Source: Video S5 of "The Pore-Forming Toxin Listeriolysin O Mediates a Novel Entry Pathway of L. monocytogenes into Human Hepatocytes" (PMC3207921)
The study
The authors examine what LLO, a secreted pore-forming toxin, does to cultured human hepatocytes (HepG2 line) and whether it has a role in bacterial entry. One set of experiments tests the toxin on live cells at 37°C and pH 7.4, with or without extracellular calcium, which cells need to reseal damaged membranes.

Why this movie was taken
Companion movies used ethidium homodimer, a membrane-impermeant dye that brightens on binding nucleic acids. This one is a control with the dye left out. HepG2 cells in calcium-free medium receive 0.5 nM purified LLO. Single panel, phase contrast only, no fluorescent marker, 100X objective. The methods state one image every 10 s for about 40 min, with LLO added 10 min after recording starts; the file has 115 frames, fewer than that implies, so the true frame interval is unsure. A "+ LLO" label is absent in the first frame and present in the last. No clock or scale bar is visible in these two frames.

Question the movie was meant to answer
Without the dye, does the appearance of the cells change after LLO is added, and if so how and when?

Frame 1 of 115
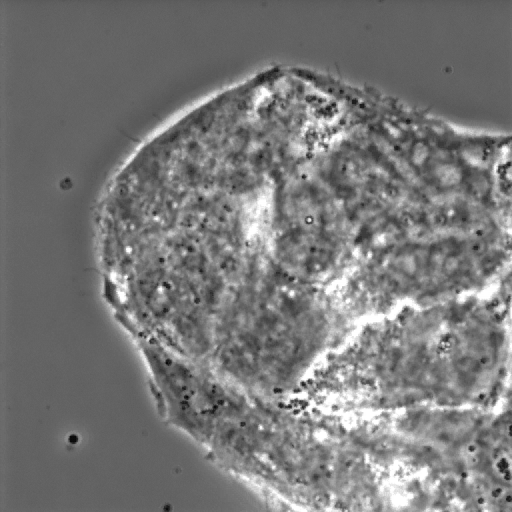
These HepG2 hepatocytes form a cohesive island and have not yet met the toxin, so this is their baseline. Each cell's plasma membrane normally holds ion gradients and keeps cytosolic protein inside. LLO threatens that barrier: it binds membrane cholesterol and, as known from other work, assembles into pores. At neutral pH in HeLa cells these passed small molecules while a low dose left cytosolic GFP inside and several doses retained the larger enzyme LDH (PMC5792490), so salt and water should cross long before large proteins do. Cells usually reseal such damage when calcium rushes in through the wound, but the calcium-free medium should remove that trigger, so pores would be expected to persist. Phase contrast reports differences in refractive index and thickness, so swelling, blebbing or dilution of the cytosol could show without any dye.

For now the cells look intact. They meet along continuous, in places jagged borders, so low calcium has not visibly pulled them apart, although it can weaken cadherin adhesion. Their cytoplasm is dense and textured, with compact granules, probably lipid droplets or lysosomes, clustered near some borders. The island's free edge is smooth and taut, carrying a few fine projections, probably filopodia or retraction fibres, and no large blebs. Nuclear outlines are hard to make out through the thick cytoplasm. A still image cannot prove that the membranes are sealed.

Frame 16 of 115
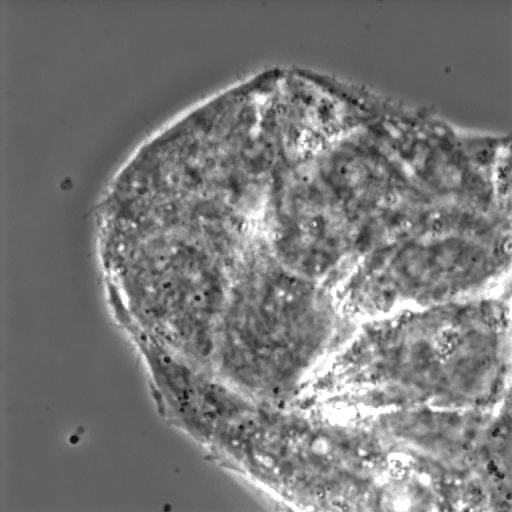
The cells are still living and remodelling without toxin: no "+ LLO" label has appeared, so these changes belong to the baseline. Granules shift and regroup inside cells whose outlines hold, including the cluster at the corner where several cells meet, which has thinned out. This probably reflects motor-driven organelle traffic, which needs ATP, though slight focus drift may account for some granules fading or changing contrast.

The clearest change is at the cell-cell contacts. The jagged border gradually straightens, and streaks fan out from the junction corners, becoming distinct in the later part of the interval. Actomyosin tension pulling on contacts loosened by calcium withdrawal could stretch the membrane into folds or fibres like these, but ordinary junction remodelling would look similar. The cells have not separated.

The island's free edge keeps its taut contour while its fine projections reposition, and no swelling or large blebs appear. Junctional streaking alone should therefore not later be credited to LLO.

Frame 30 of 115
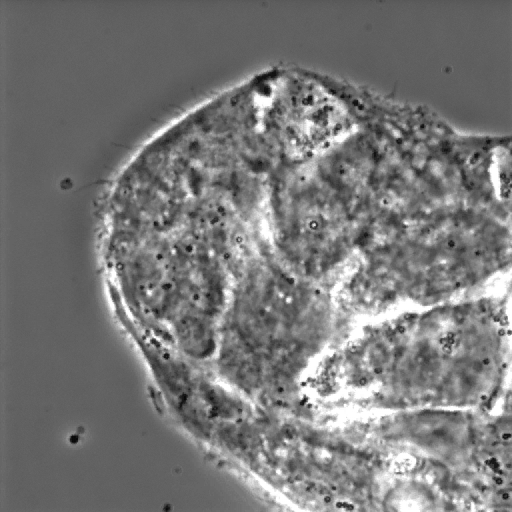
The cells are still in their toxin-free baseline (no "+ LLO" label yet), and their contacts continue to remodel. The wedge-shaped cell whose corner carried fanned streaks now ends in a blunter, rounded tip. Its streaks merge into a smoother outline mostly by the middle of the interval, and that shape then persists. Actomyosin tension probably draws in the stretched folds or fibres as calcium-dependent cadherin adhesion weakens. The sharper borders could mark shallow clefts between cells, but no open separation is clear.

Granules throughout the island become crisp and dark-rimmed, then partly soften again. That synchronous, partly reversible change points to focus rather than new vesicles. Because granules are again distinct at the multicellular corner, the thinning I noted there earlier was probably focus or reversible movement, not lasting loss.

The free edge stays taut with mobile fine projections, and no swelling or large blebs appear. Tip rounding and sharper granules therefore also predate the marked LLO addition.

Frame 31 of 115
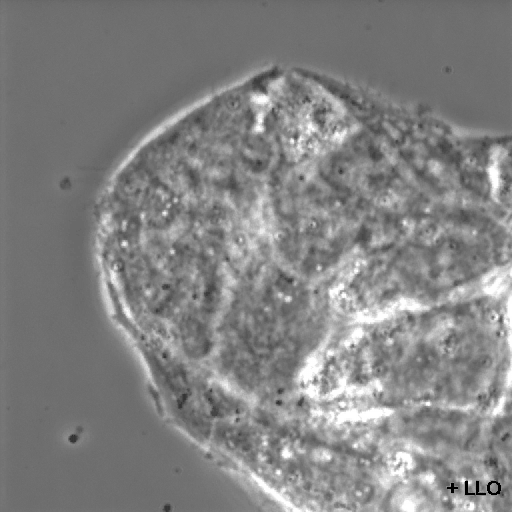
LLO has now been added, according to the label, but the cells show no clear injury yet. The toxin has to diffuse to the membrane, bind cholesterol and assemble before it can form pores, and at 0.5 nM that probably takes longer than this single-frame step, although a pause during addition could make the real gap longer.

Granules across the island lose their dark rims, and some turn bright, while the cluster inside the wedge-shaped cell keeps its place. Such an abrupt, shared change fits a focal shift caused by adding liquid better than loss of organelles: fine texture falls by over a third in one step, and the cell-free medium changes level too. The cell borders also dim, and the wedge cell's lower border looks broken into segments. Focus could explain this too, but junctional movement during a pause is possible.

The island keeps its outline, with no blebs, swelling or general clearing of the cytoplasm. Early pores could still be passing ions unseen. Because focus and contrast both step here, the cells' brightness should not be compared across the moment of addition, and this blurred frame is a poor baseline for the toxin phase.

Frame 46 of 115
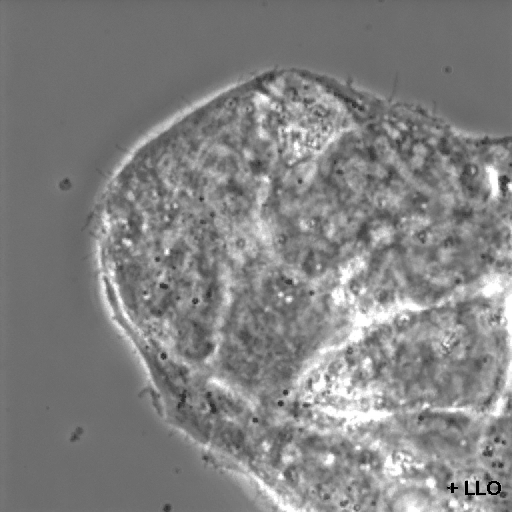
The cells have been exposed to LLO for 15 frames, yet they still look structurally intact. If the label marks the stated 10 min, 30 frames passed before it, the interval is about 20 s, and this is about 5 min after addition. Their cytoplasm keeps its dense texture, and its brightness relative to the medium holds steady, with no blebs or evident swelling. Pores may still be assembling, or may be few enough for ion pumps to offset the leak; phase contrast cannot tell these apart.

The contacts keep remodelling. At the wedge-shaped cell's tip, bright granular material gradually spreads along the lower border, while the upper border draws into a smoother, continuous band. A phase-bright space between two cells near the island's apex shrinks, mostly late in the interval, perhaps a cleft or canaliculus-like lumen closing; a similar slit elsewhere persists, so focus alone is a poor explanation. Similar junctional changes preceded LLO, so they cannot be assigned to it.

Granules keep shifting, and fine projections reposition along the taut free edge, suggesting that motors and cytoskeleton still work.

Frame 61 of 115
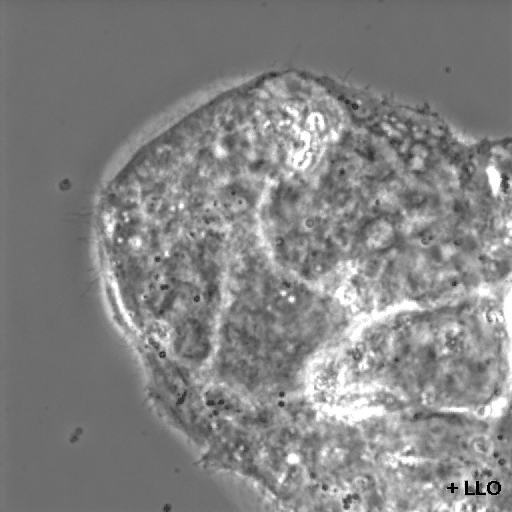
The hepatocytes begin to show injury 30 frames into LLO, about 10 min at roughly 20 s per frame. From about frame 48 the cytoplasm of the large cell at the free edge, and of cells beyond the apex, grows steadily lighter relative to the medium; the wedge cell follows about ten frames later, and the cell between changes little. Because phase-dense material looks dark, this fits cytoplasm being diluted as salt and water enter through LLO pores, although thickness also affects contrast. The stagger suggests that cells differ in pore number or pumping capacity.

Along that large cell's free edge, a pale, smooth band broadens outside the dark cell margin, slowly at first and faster in the last few frames. The margin behind it holds its place, so the cell body is not drawing back. A shallow bleb, membrane lifting off the cortex, is likely, though a lamellipodium is possible. Elsewhere the edge becomes notched and spiky, suggesting local retraction.

Contacts are also reorganised. Just beneath the apex, a diffuse granular patch condenses into bright, winding contours from about mid-interval, probably membrane folds or fluid-filled spaces. The border between the two large cells sharpens into a continuous curve, and granules in the wedge cell's tip gather into a rounded cluster. Junctions were already remodelling before toxin. Nothing has burst.

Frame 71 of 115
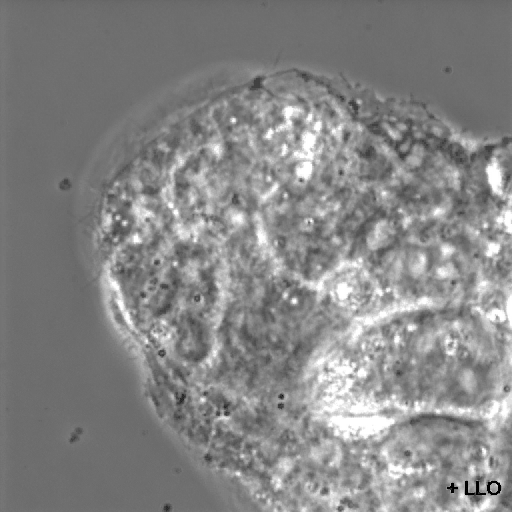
The hepatocytes now lose the flat free edge: the pale band beside the apex lifts into a broad, smooth membrane bleb. About 40 frames into LLO (roughly 13 min), its outer edge has advanced through the interval and is slowing by the end. It contains no visible granules and fades almost to the refractive index of the medium, suggesting watery contents. Probably LLO pores admit ions and water, and the membrane lifts off its actin cortex where attachment is weak; without calcium, repair should be poor.

The cell bearing the bleb lightens faster than any other in this interval, mostly in its first half, and cells beyond the apex and the wedge cell follow, as expected if swelling and dilution accompany the bleb. Rounded pale areas become clearer in several cells, perhaps vacuoles. Beneath the wedge cell, the neighbour's kinked margin smooths into an arched contour, while bright folds at the contact merge into one lens-shaped patch, perhaps trapped fluid. Ongoing junction remodelling could contribute to this.

The cell between the blebbing cell and the wedge cell stays dark and granular, so injury is uneven, and granules remain inside all of them. The cells have thinned optically but have not visibly emptied; phase contrast cannot show the pores themselves.

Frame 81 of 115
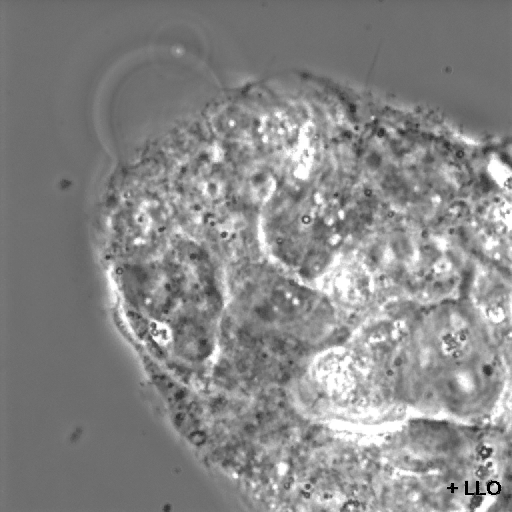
The hepatocytes are losing control of their volume and surface: the free-edge bleb changes form abruptly, then swells slowly. Over about two frames near frame 73 (under a minute) the broad, low dome gives way to a narrower, taller one, soon pinched at its base. The smooth, nearly medium-dense contents suggest watery cytosol pushed under membrane freed from its actin cortex, probably because LLO pores let in salt and water; the sudden step may mark a wide stretch of membrane coming loose at once. A lone granule then appears at changing positions within the bleb or at its rim.

The blebbing cell's own cytoplasm stops lightening as the bleb fills, while the wedge cell and cells beyond the apex keep lightening, so dilution is still spreading through the island. Small bright round bodies become distinct beyond the apex, probably vacuoles. Inside the wedge cell, the tip granules compact into a rounded mass with a smooth, pale rim, while a smoother area, possibly the nucleus, emerges around a bright spot. That spot may be a vacuole, since a nucleolus normally looks dark in phase, though focus can invert contrast.

The wedge cell's upper bright border breaks up and the lens-shaped patch below flattens, so contacts are deforming too. The cells remain granular and unburst.

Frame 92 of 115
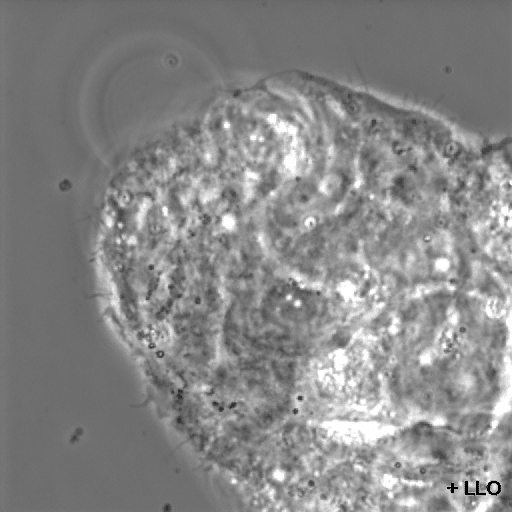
The hepatocytes' blebbing approaches a plateau while surface deformation spreads. The large bleb widens by only about 7% and its outline fades, as if the osmotic drive were nearly balanced by membrane tension or the contents had become more dilute; it does not visibly burst or retract. The lightening of the cytoplasm also pauses across the island, which fits a temporary balance. In other work LLO loses activity within about 10 min at 37°C and neutral pH (PMC5792490), so from now on pores formed earlier may be doing most of the damage. A granule still changes position from frame to frame, mostly along the bleb's rim and sometimes across its face, but not beyond it, as if the membrane confined it.

Beyond the apex, the free margin gradually smooths and a granule-poor band widens beneath it, perhaps a shallow bleb or swollen cortex. There, compact dark spots, probably nucleoli, become visible inside the cells, as if thinner cytoplasm now hid the nuclei less. Curved folds multiply around the bright apical patch, mostly late, suggesting membrane buckling or shifting cell overlap.

Borders blur and the wedge cell's granular mass loses its smooth rim. LLO-induced swelling could cause this, but granules also change from dark to bright, so focus contributes. Granules held in place argue against complete emptying, though partial protein loss remains possible.

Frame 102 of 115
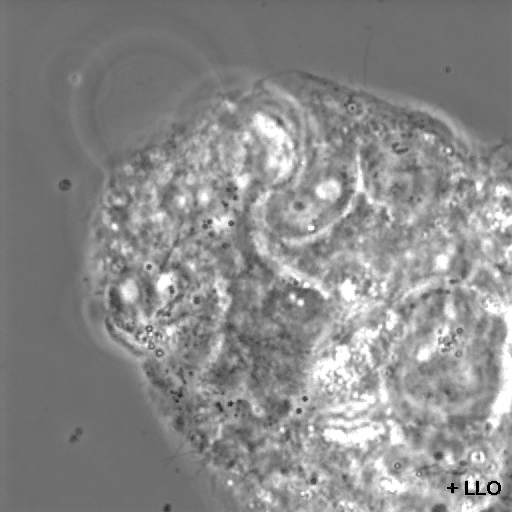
The hepatocytes are now blebbing at more than one place, so the surface injury is spreading while the first large bleb grows only slightly. On the flank away from the apex, the margin swells outward from about mid-interval into a low, smooth bulge. Beneath it, bright oval bodies become distinct, probably fluid-filled vacuoles. A faint second arc overlaps the large bleb's base near the apex and could be another bleb. Lightening of the cytoplasm resumes, most strongly beyond the apex. Persistent LLO pores that admit salt and water while calcium-dependent repair is blocked would explain this, with membrane separating wherever cortical attachment fails.

On the lower edge, a small, dark round bleb grows over a few frames and is gone again by the end, within about 2 min. Its contents are denser than the pale domes, and its disappearance resembles an ordinary bleb pulled back by a reassembled cortex, so that stretch probably keeps dense cytosol and working actomyosin, though detachment is not excluded.

Contacts also deform: the branched border beside the apical cell sharpens, and the lens-shaped patch below the wedge cell breaks late into parallel folds, suggesting buckled membrane. A broad round outline appears in the wedge cell, either a swollen nucleus or the cell body rounding up. The large bleb's granule, briefly joined by a second, stays at or inside its rim. No rupture is visible.

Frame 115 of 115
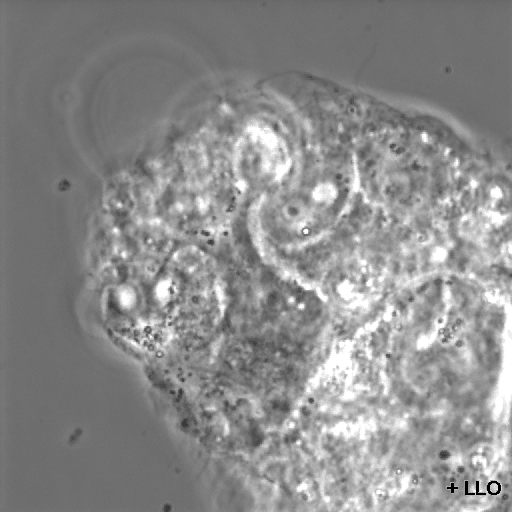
The hepatocytes end the recording still swelling and blebbing. The first large bleb has nearly plateaued, while the flank bulge lifts farther from its margin, the second arc near the apex becomes a clearer dome, and the smooth margin beyond the apex lifts as another low bulge. A pale fringe also emerges outside the granular lower edge, perhaps another bleb or a retracting cell body. Cytoplasm beyond the apex keeps lightening to the last frame, whereas the dark cell in the middle of the island hardly changes. Continued salt and water entry through unrepaired LLO pores would explain this uneven spread.

Inside, the bright apical patch gradually rounds into a ring-like body, probably a vacuole or curled membrane fold. In the flank cell, a rounded outline sharpens mid-interval and persists, perhaps a swollen nucleus. The wedge cell's lower border and the folds below it fragment, though focus may contribute. The granule keeps reappearing at the large bleb's rim and never clearly beyond it, so it is probably held inside or stuck to the membrane.

Without dye, then, the cells lighten and bleb after LLO, which argues against the dye being required. The study's toxin-free, calcium-free companion movie shows neither change over the same number of frames, so LLO is the likely cause. With no marker here for pores or viability, pore formation and cell death remain unproven in this movie.

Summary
HepG2 cells control their volume by keeping ions and proteins behind a sealed plasma membrane. LLO is known to pierce cholesterol-containing membranes, and withholding calcium should impair resealing. Before toxin (frames 1-30), the cells kept a taut free edge without large blebs while granules moved and contacts remodelled. The "+ LLO" label appears at frame 31; if that marks the stated 10 min, the interval is about 20 s.

The cells looked intact at frame 46 (about 5 min after LLO). From about frame 48 their cytoplasm began to lighten, at different times in different cells, and a pale band slowly broadened along one free edge to frame 61 (10 min). By frame 71 (13 min) the band was a smooth dome; near frame 73 it became a taller bleb within about two frames, then neared a plateau by frame 92 (20 min). More bulges and large bright vacuole-like bodies followed to frame 115 (28 min). Salt and water entering through unrepaired pores, diluting the cytosol and lifting membrane off its actin cortex, probably explains this. No large bleb visibly burst.

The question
Yes: without the dye, the cells still change after LLO. They lighten, bleb, deform their contacts and surface folds, and gain bright round bodies. The onset is delayed: nothing clear at frames 31-46, lightening from about frame 48, a broadening band by frame 61, a dome at frame 71, a large bleb at frames 74-92, and several sites by frame 115. The dye is therefore not needed. The companion movies support LLO as the cause: toxin-free cells in calcium-free medium neither lightened nor blebbed over 115 frames, although their contacts remodelled. Cells given the same LLO with dye did both, and ethidium signal climbed gradually after LLO, becoming strong after about frame 66, so their membranes had become permeable. Cells given 0.5 nM LLO in the movie not labelled calcium-free hardly lightened and showed thin, ruffle-like protrusions, consistent with calcium-dependent repair. This movie itself did not measure pores, repair or death, and each condition is a single field.

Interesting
1. The large pale bleb stays inflated, whereas a small dark bleb on the lower edge comes and goes within about 2 min (frames 96-101). Blebs are thought to retract when a cortex reforms inside them (PMC4632591), so the large bleb may lack that cortex. I am confident of the difference, unsure of the cause. Test: image labelled actin and membrane, and add osmotic protectants of graded size.

2. Cells in one island are injured unequally. Those at the free edge and beyond the apex lighten from about frame 48, the wedge cell about ten frames later, and one inner cell hardly at all. Toxin access, membrane cholesterol or pumping capacity could differ. I am confident of the stagger, less that it reports dilution. Test: labelled LLO with a potassium or volume indicator in the same cells.

3. Bright round bodies appear from about frames 71-81 and larger ones at frames 92-115. They could be swollen endosomes, dilated ER or invaginated surface membrane. Confidence is moderate that they are new, low on identity. Test: fluid-phase dextran, organelle markers and electron microscopy.

